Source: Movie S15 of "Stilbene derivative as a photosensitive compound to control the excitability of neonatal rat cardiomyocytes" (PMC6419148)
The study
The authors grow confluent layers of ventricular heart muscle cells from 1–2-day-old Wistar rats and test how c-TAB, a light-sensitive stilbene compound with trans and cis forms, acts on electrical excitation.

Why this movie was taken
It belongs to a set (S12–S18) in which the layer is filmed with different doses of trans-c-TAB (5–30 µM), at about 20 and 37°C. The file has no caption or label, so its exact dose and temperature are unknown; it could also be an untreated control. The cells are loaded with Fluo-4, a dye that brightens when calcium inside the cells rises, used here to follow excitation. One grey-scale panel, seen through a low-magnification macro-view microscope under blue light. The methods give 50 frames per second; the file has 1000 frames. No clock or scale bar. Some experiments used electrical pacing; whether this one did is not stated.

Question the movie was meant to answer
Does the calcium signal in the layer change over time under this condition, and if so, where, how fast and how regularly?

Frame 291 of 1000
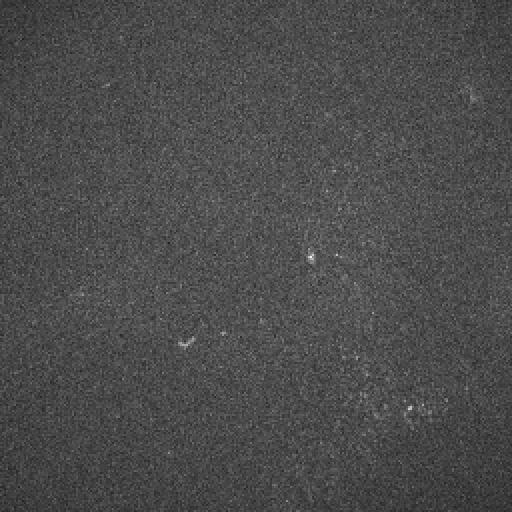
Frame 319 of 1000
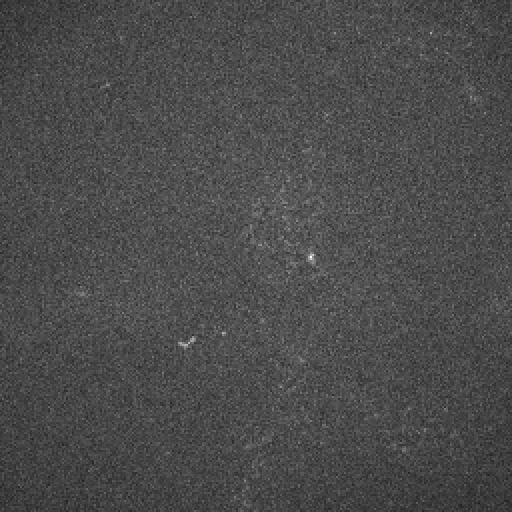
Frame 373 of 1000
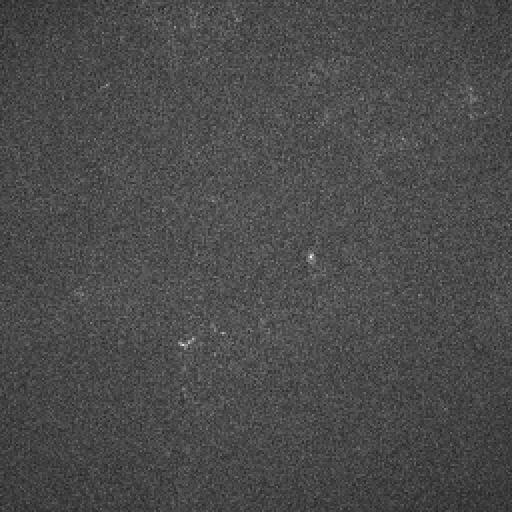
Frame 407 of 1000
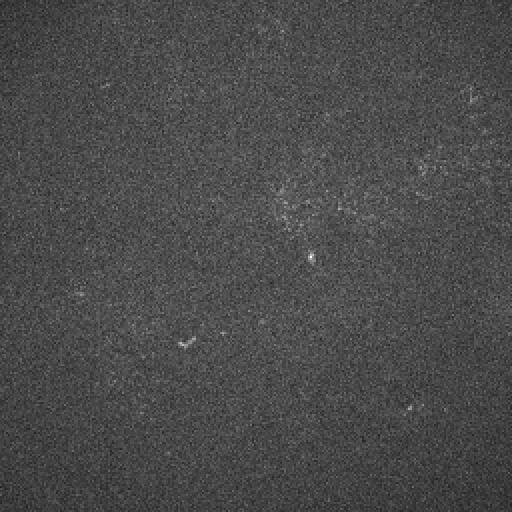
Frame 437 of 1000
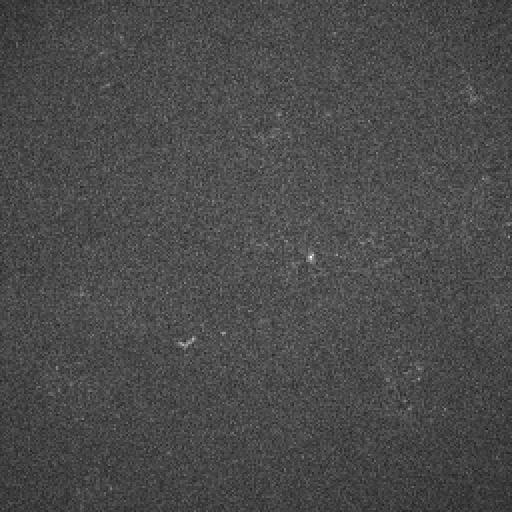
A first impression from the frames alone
The apparent focus lies at or next to the cell that is brightest in other waves. Around frame 407 a tiny site fires while its visible neighbours are quiet, then a group grows around it by 428. The same spot is the brightest point of the cluster when ordinary fronts pass at 35, 286-291, 770 and 970. It is dim between waves, so it is not static debris. The early firing comes about 115 frames after its previous activation, roughly half the edge interval. Established knowledge: myocytes with heavy calcium load can release store calcium spontaneously and depolarise through the sodium-calcium exchanger. Inference: a cell or small group with unusually large transients may have triggered an extra beat. High dye loading may simply make this the first cell visible in a faint wave.

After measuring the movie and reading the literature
Extra beat starts next to brightest cell
In a drug-slowed heart-cell layer, one extra beat out of 60 activations of the same small cluster appears out of nowhere within a few cells of its brightest spot, but that spot is the brightest in all six movies and is driven by passing waves in the other 59, so brightness is no evidence that it caused the beat.

First, what is missing. This is one event, the store calcium and voltage tests that the calcium-overload idea needs cannot be run on the movie, and the timing that separates the origin from the bright spot is only two to four file frames.

S15 is a neonatal rat heart-cell layer in 15 uM trans-c-TAB at 37 C. Its fronts are broken, with free ends. The first reader saw one beat that seemed to begin at or next to the brightest spot of a lower-right cluster, and suggested a calcium-loaded cell set it off.

The beat is real. A tiny rise appears at frames 401-405 and grows into a patch. It lies 170 px from any rise detected in the previous ~30 frames, the only interior start of its kind in S15, S16 and S17. It follows the previous activation by 127 frames; the other intervals at the spot are 202-350. It spreads outward, whereas three of the four ordinary waves in S15 clearly cross as a plane.

'Next to' holds. In the extra beat only 1% of responding local sites lead the spot by more than 2 frames, against 21-56% in the other 59 of 59 activations over six movies. 'At' probably does not. A site 17 px to the right leads by 2.7-3.7 frames, and in none of the other 59. With real noise, simultaneous firing would give 3.7 with probability 0.022, and 2.7 more often.

The calcium-load reading is not supported. The spot's transient is no larger in the extra beat (55.5 against 54.7-55.6), and there is no ramp before it. The brightest point of the cluster is at this spot, within 2 px, in six of six movies, including the drug-free control. Brightness is therefore lasting; dye load or thickness is an inference.

The cause is untested. An ectopic beat is favoured. Hidden re-entry is possible: the previous wave ended beside the cluster near frame 325, and other tissue was re-excited after 106 frames. Reweighted traces show no rise after the wave's tail in seven corner patches, but the far corner gives no signal even during waves.

The paper uses these movies for speed against dose; Figures 3, 4 and 5 and the supplement show no focal beat. Spatially restricted ectopic origins are already known in such layers (PMC4452796). What remains new is one unrepeated example beside a bright spot. Interest is low.

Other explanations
1. Calcium-overloaded bright cell as trigger (reader), about 10%. For: within 17 px of the origin, and among the earliest 1-2% of sites. Against: probably not first; transient not larger than usual, no ramp; wave-like order in 59 of 59 other activations. The decisive tests (voltage, store load, inhibitors) cannot be run here.
2. Hidden re-entry or reflection, about 30%. For: the preceding wave ends just below right of the cluster near frame 325; broken fronts re-excite (300,215) after 106 frames; the far corner (460-511, 450-500) is blind, z 1.5 even during a wave, and (420-460, 450-500) is weak, z 4.4. Against: in 7 of 7 corner patches weighted by the responsive pixels of S13 and S14, the 329-399 maximum lies at the first or second frame of the window, as for a decaying tail (z up to 12.5), so no later rise exceeds it. A small rise on a tail is not excluded.
3. Faint front from the right margin, about 5%. Against: four edge-side sites with z 3.6-11.2 in the ordinary wave stay at z <=1.4 in 340-398; two weighted eastern patches z <=0.7. (455,408) reached z 3.5, (440,440) 5.8 and (419,405) 3.2 in that window; the first two may be noise and decay tail.
4. Noise, splice or display artefact, below 2%: spot z 31 and the patch propagates.
5. Pacing at this place, about 3%: none documented for this movie.

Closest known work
Nearest: PMC4452796 (passages opened), neonatal rat layers with Fluo-4; most spontaneous activity was ectopic with spatially restricted origins, with several activation sites in one recording, and re-entry on glass. Same: local, changing origins. Left as new: only that one such origin lies beside, and probably not in, the brightest dye-loaded spot, under c-TAB; one event.
PMC11351629 (passages opened): Fluo-4 neonatal rat layers slowed by hypoosmotic solution, then spirals and wavelets with several excitation sites. Differs: cause, no bright-cell question.
PMC4807758 (passages opened): azoTAB lowers sodium and calcium currents and raises potassium current; no focal beats in the passages read.
PMC6687119 (abstract opening only): modelled link between spontaneous calcium release and re-entry.
Searches 18-20, 23, 24, 30, 31 returned no title or opening that tests foci against cell brightness; full texts were not searched.

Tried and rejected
3-D labelled birth search: in S15 a check merged the 399 patch with another wave, and in dense-wave movies bright spots inside passing waves counted as births; replaced by the frame-wise detector of a check, which finds the visible case. An eastern hint near (480,400), frames 357-369, failed two weighted traces (z 0.8; z 0.7). Bootstrap onsets at W and S sites too wide to use. The pixel bootstrap ignores temporal noise, so the noise test of a check was added; it weakens 'the spot is not first' to likely. The first corner test was insensitive at (470,450); a check reweighted it, and the far corner remains blind.

